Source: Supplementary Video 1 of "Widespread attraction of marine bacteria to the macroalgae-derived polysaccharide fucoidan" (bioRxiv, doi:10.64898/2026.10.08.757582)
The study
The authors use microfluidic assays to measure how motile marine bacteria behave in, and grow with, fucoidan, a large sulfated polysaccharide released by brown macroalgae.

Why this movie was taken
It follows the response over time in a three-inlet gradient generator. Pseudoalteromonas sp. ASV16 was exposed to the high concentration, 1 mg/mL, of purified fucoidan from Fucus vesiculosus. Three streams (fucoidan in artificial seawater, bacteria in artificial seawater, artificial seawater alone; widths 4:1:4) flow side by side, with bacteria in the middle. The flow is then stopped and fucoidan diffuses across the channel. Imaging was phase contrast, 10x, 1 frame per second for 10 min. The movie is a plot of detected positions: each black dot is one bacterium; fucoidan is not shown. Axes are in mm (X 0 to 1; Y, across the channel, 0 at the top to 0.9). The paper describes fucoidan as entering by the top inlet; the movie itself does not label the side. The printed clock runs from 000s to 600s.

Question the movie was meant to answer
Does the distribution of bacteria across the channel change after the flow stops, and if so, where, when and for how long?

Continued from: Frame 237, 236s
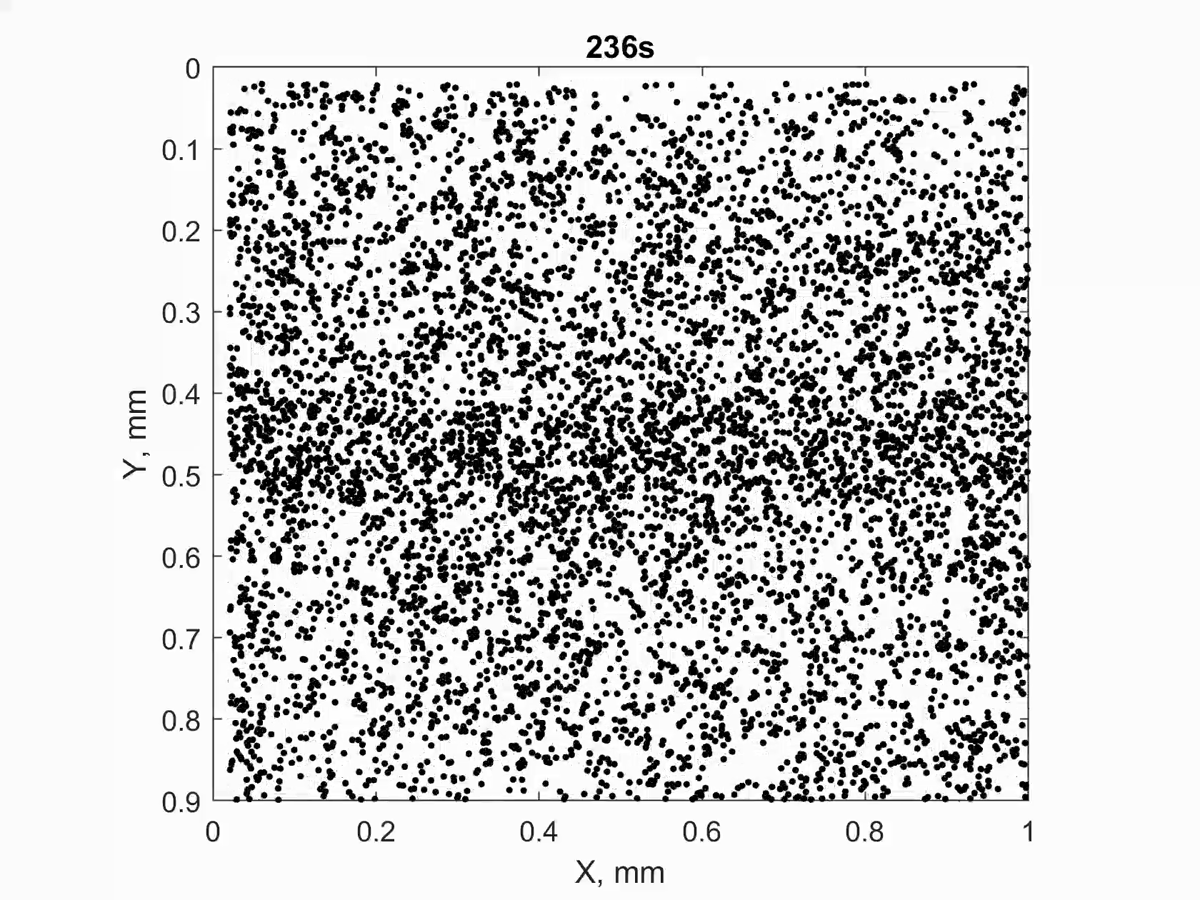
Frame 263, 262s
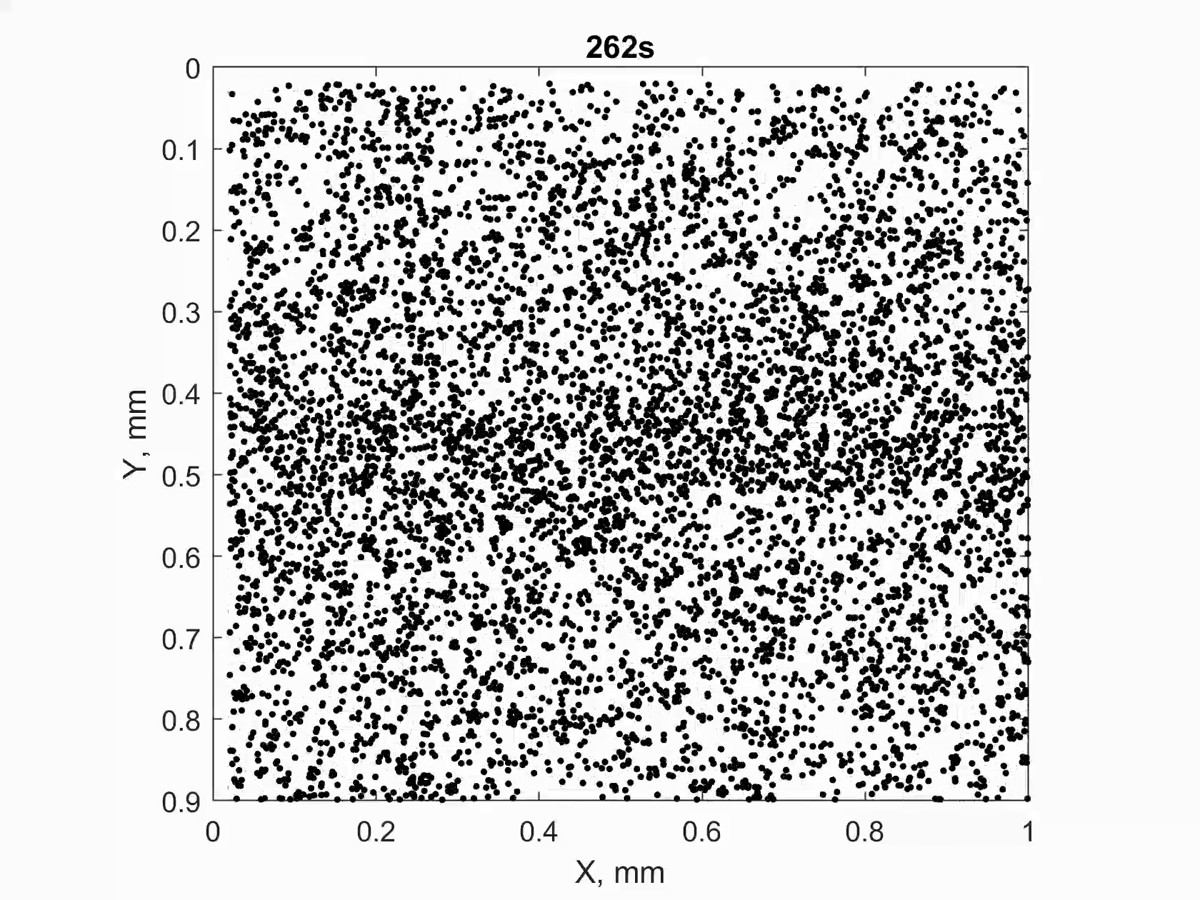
The swimmers complete their return to balance in this interval: by about 262 s the near and far flanks are equal in density to within a few percent, with no renewed drift toward the presumed fucoidan side and no retreat from it. The far half gains slightly, as the tail of undirected mixing would bring. The steadiness that follows from such a balance probably reflects continual exchange of swimmers rather than cells that have stopped moving.

The balance sharpens the question of the cue. Intact fucoidan, if it diffuses as slowly as a large polymer should, would still be graded near mid-channel, where swimmers keep crossing without visibly redistributing. That would fit a smaller, faster-spreading cue behind the early attraction. Adapted or saturated receptors would also leave cells unresponsive, and the movie cannot separate the two.

The central excess persists at about 0.4 to 0.53 mm, still consistent with a poorly motile core.

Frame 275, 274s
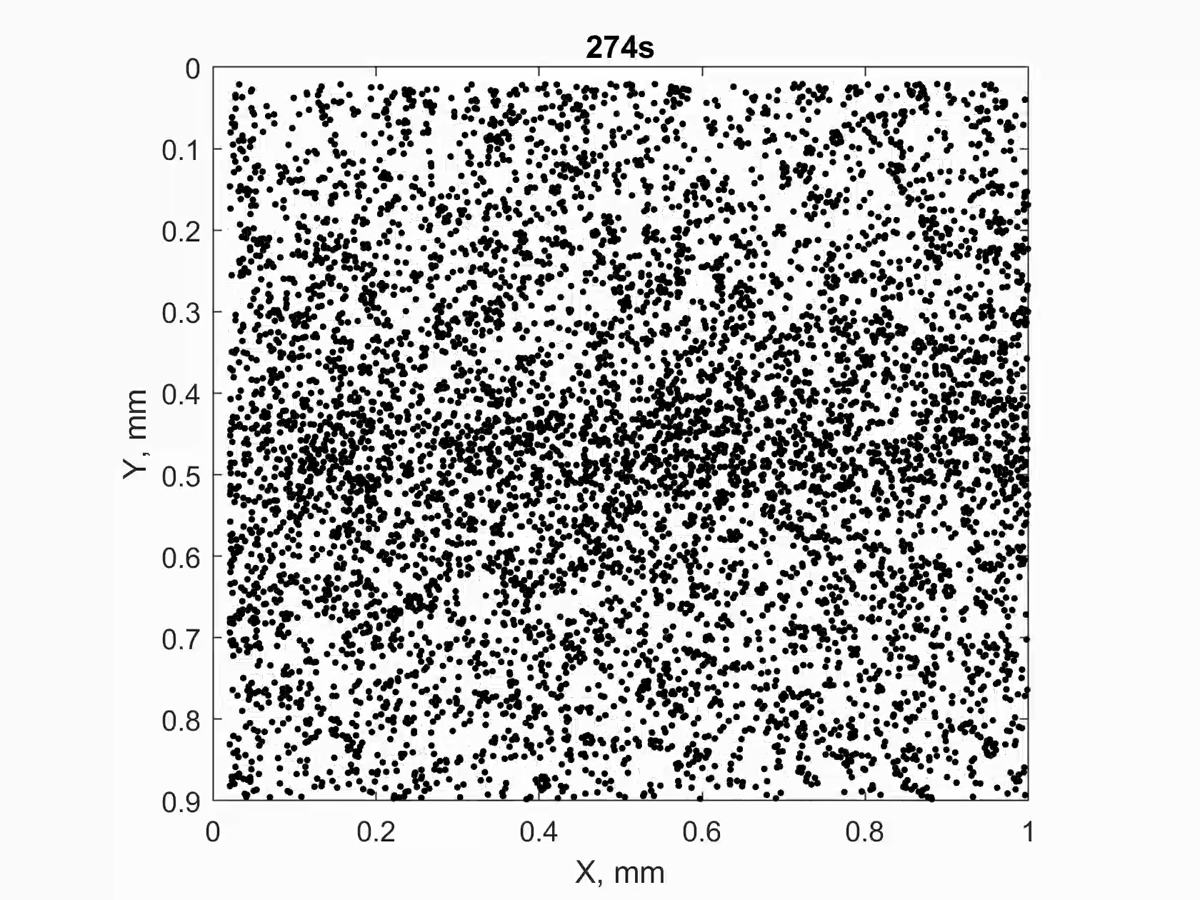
The swimmers remain in a near-steady, mixed state over these 12 seconds, with no sustained drift toward the presumed fucoidan side or away from it. Gaps and clusters in the far half reshuffle from one moment to the next without a net gain or loss, as expected when undirected swimmers cross in both directions. The early attraction has therefore left no lasting accumulation on the plotted source side by this point.

The central excess stays at about 0.4 to 0.53 mm, while the patches inside it keep rearranging. Residual flow is an unlikely reason: cells that do not swim show no shared shift along the channel, staying within a micrometre or two on average over tens of seconds. Swimmers passing through and Brownian jiggling of the non-swimmers more probably cause the turnover. The band's stable position across the channel still favours a poorly motile core.

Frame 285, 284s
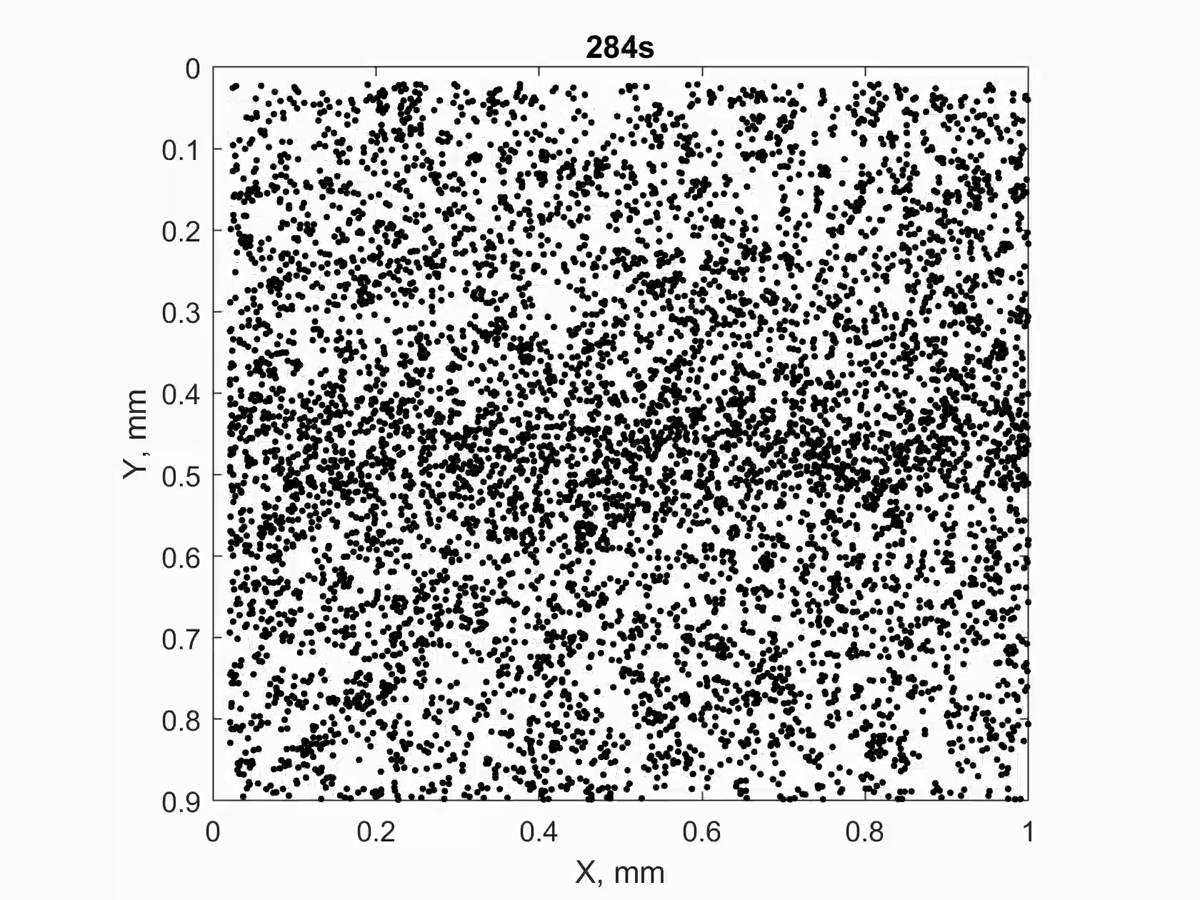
The swimmers hold their mixed distribution over these 10 seconds, with no sustained drift toward the presumed fucoidan side or away from it. Both flanks stay similarly filled, and the sparse and crowded patches in the far half, between about 0.6 and 0.85 mm, rearrange within a couple of seconds without a net gain. Undirected swimming in both directions probably maintains this balance, so the early attraction still shows no sign of returning.

The central excess remains at about 0.4 to 0.53 mm. Its far edge reaches toward 0.6 mm in places, but over this short interval these extensions come and go, and a poorly motile core remains the best reading.

The absence of a wall layer has limits. No cells are plotted within about 0.02 mm of the near edge, probably an analysis margin, and dots run up to the plot's end at 0.9 mm, so the far wall may lie beyond it. A very thin layer of bacteria against either wall could be missed.

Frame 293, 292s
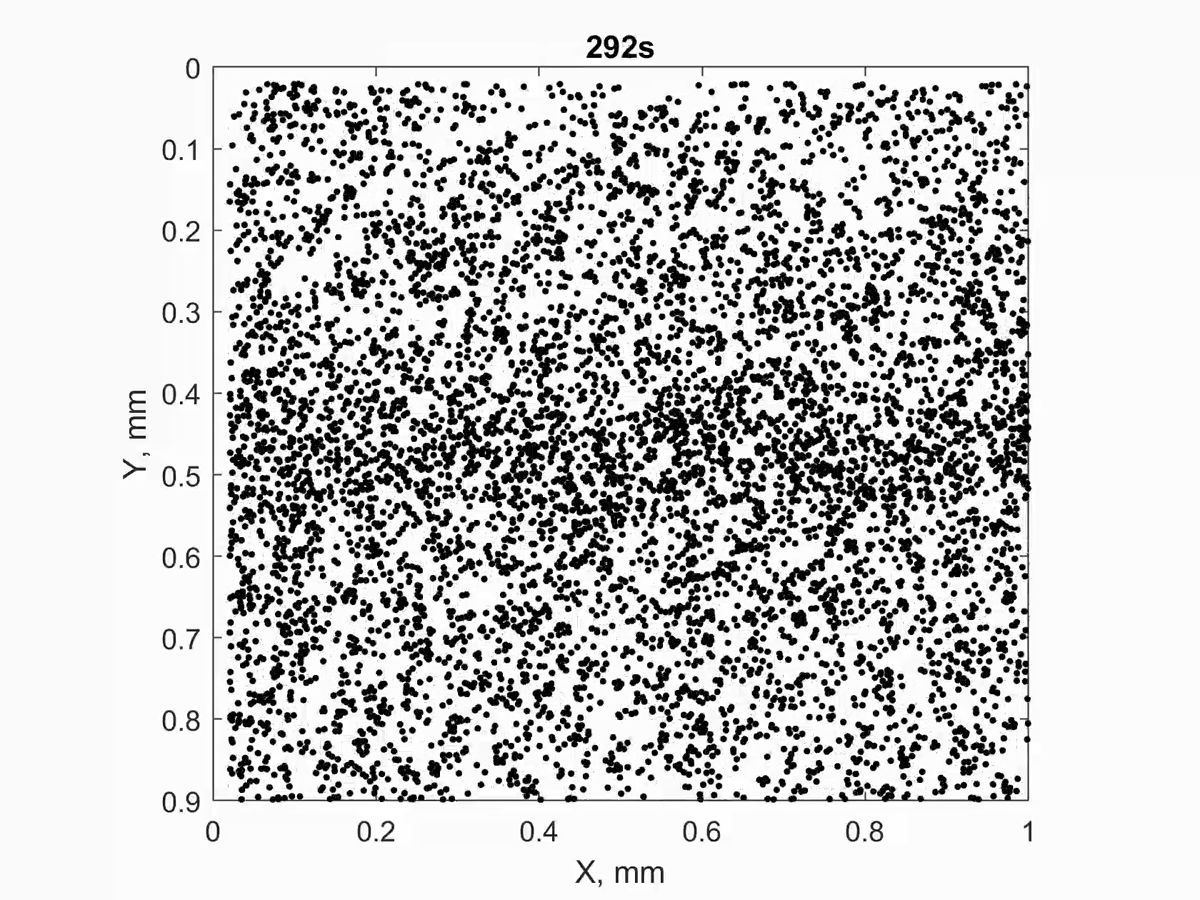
The swimmers keep their mixed distribution over these 8 seconds, with neither a renewed drift toward the presumed fucoidan side nor a retreat from it. Gaps in the far half, such as those between 0.7 and 0.8 mm, fill while others open within 4 seconds. Neither flank gains cells steadily, so individual swimmers are probably still exchanging places while the population as a whole stays balanced.

The central excess persists at about 0.4 to 0.54 mm. Its edges look somewhat softer now, but this is no larger than the moment-to-moment variation in its outline, so it does not show that the core is dispersing. If weakly motile cells make up part of the core, they should broaden it slowly over the coming minutes, whereas truly non-swimming cells should leave its width almost unchanged; this interval is too short to tell them apart.

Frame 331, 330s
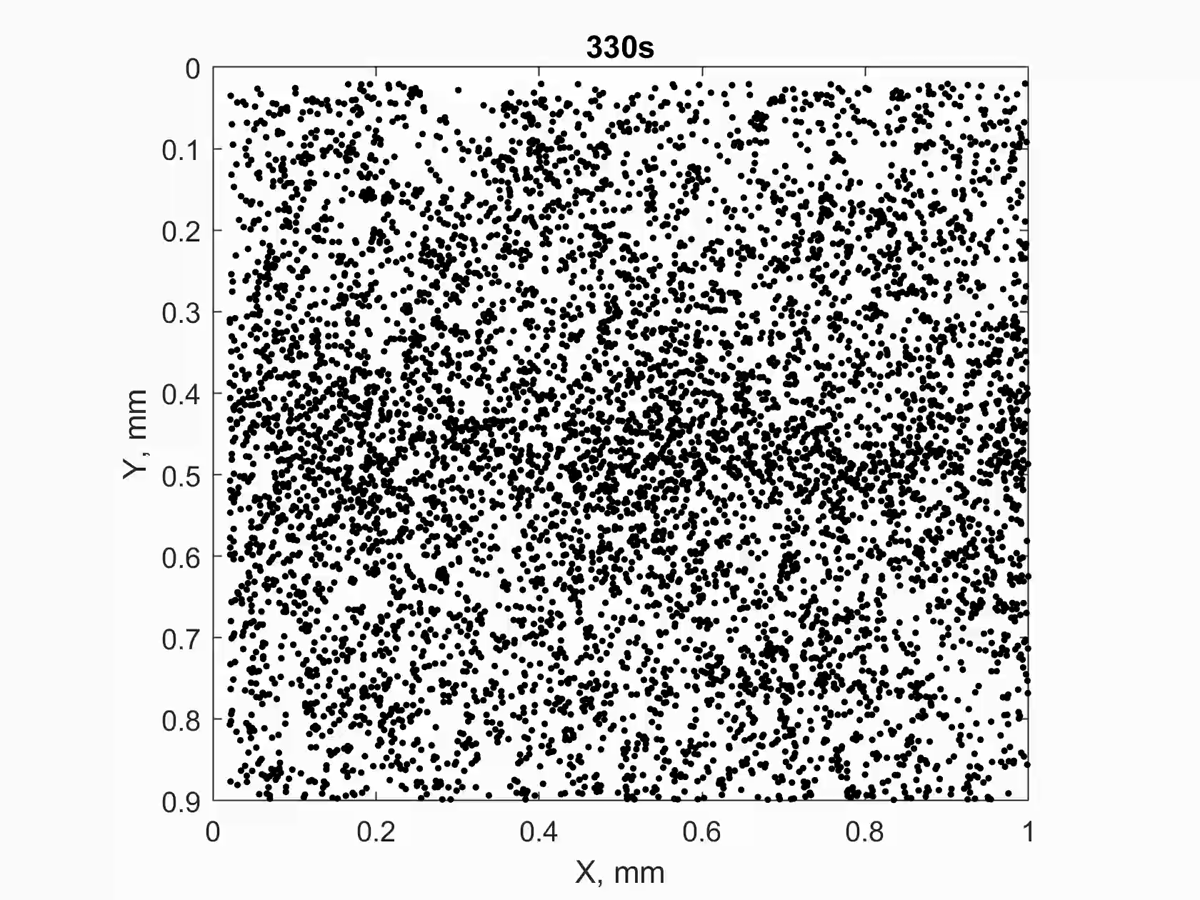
The swimmers maintain balance between the flanks over these 38 seconds, with no sustained move toward the presumed fucoidan side or away from it. Gaps open and refill within seconds on both flanks, including beside the near edge and between 0.6 and 0.85 mm, so the sparse patches now present there are best read as chance fluctuations from individual swimming rather than local avoidance. The early attraction has shown no recovery, which fits a cue whose gradient has largely flattened, or cells that have adapted to it.

The central excess still lies at about 0.4 to 0.54 mm, but it has widened slowly: from about 0.11 mm across at half height at 88 s to about 0.14 mm now. The density inside the core has hardly changed, so the widening comes mainly from its flanks, first as swimmers refilled the far side. Brownian motion alone would soften each edge by only some 10 to 20 µm. A mostly non-swimming core surrounded by slower-spreading cells fits both the stable centre and the softer edges.

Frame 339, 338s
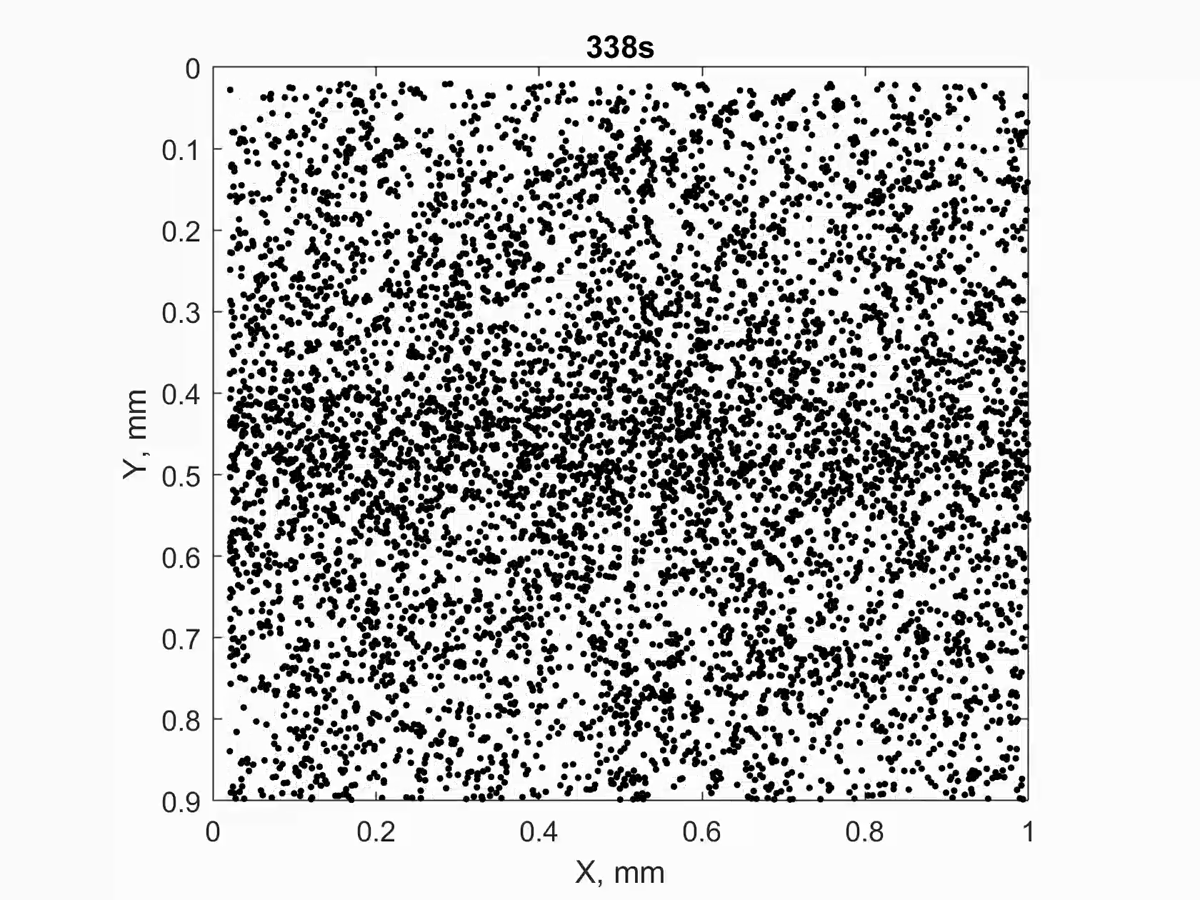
The swimmers stay mixed across the channel over these 8 seconds, with no net drift toward the presumed fucoidan side or away from it. They also still appear to be moving actively: gaps up to nearly 0.1 mm wide, one beside the near edge and another just beyond the central band at about 0.6 to 0.66 mm, largely refill within 2 seconds while new ones open elsewhere. Crossing half such a gap in that time takes roughly 20 µm/s or more, well within the range of swimming marine bacteria, though cells moving into focus could contribute. Non-swimming cells show no shared drift, which argues against residual flow. Loss of motility is therefore an unlikely reason for the faded attraction; a flattened cue or adapted receptors remain more plausible.

The central excess holds at about 0.4 to 0.55 mm over this short interval, as expected if its core is mostly non-swimming cells.

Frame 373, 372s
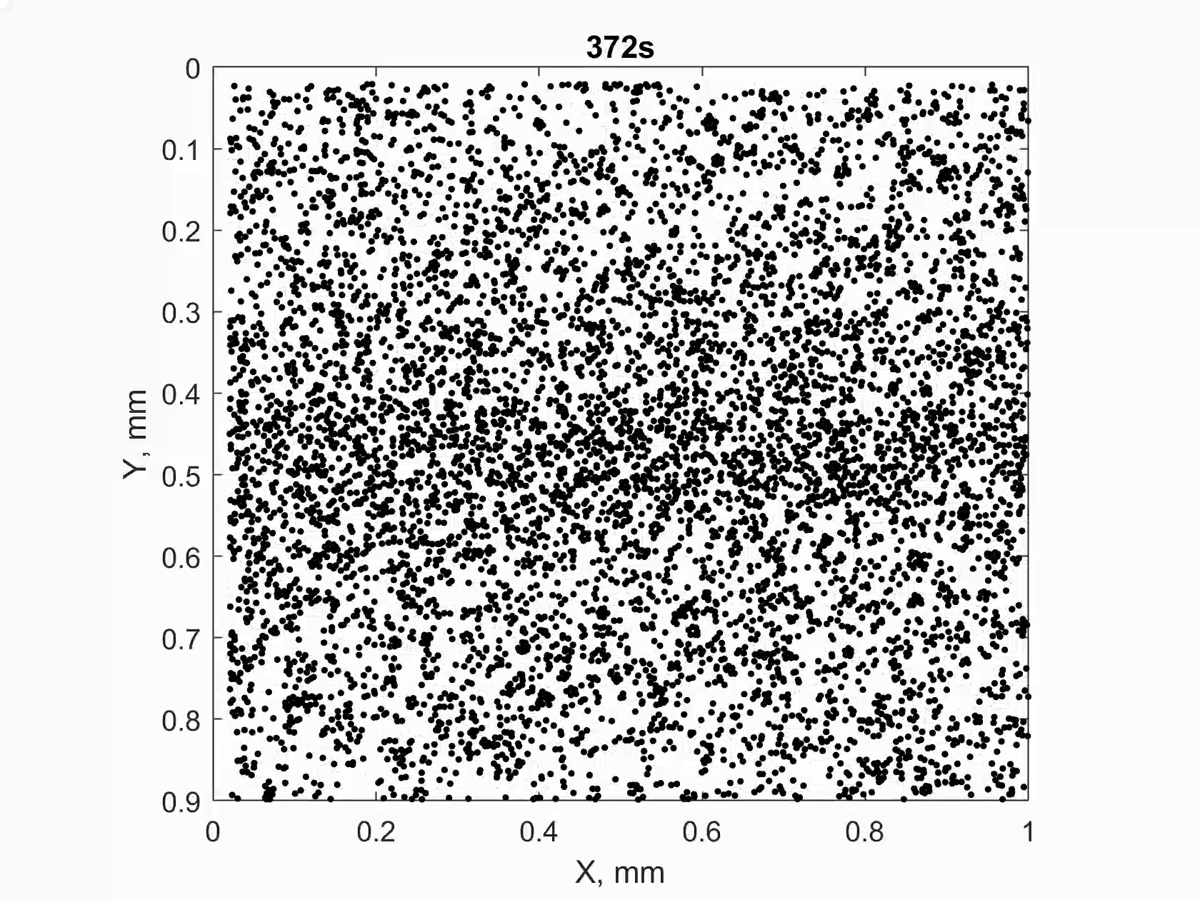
The swimmers keep their balance between the flanks over these 34 seconds, with no sustained drift toward the presumed fucoidan side or away from it. Gaps beside both edges and just beyond the central band come and go between moments, so none marks a zone the cells avoid.

Density on each side falls gradually from the central band, now at about 0.4 to 0.55 mm, toward the outer edge. Fast undirected swimmers alone should have flattened such shoulders by now. Cells of intermediate motility, such as slow or intermittent swimmers, probably make up part of the shoulders around a mostly non-swimming core. Weak attraction to an intermediate cue level could also hold cells near the centre, but the rough symmetry and the lack of movement of the band as the cue spread make this less likely.

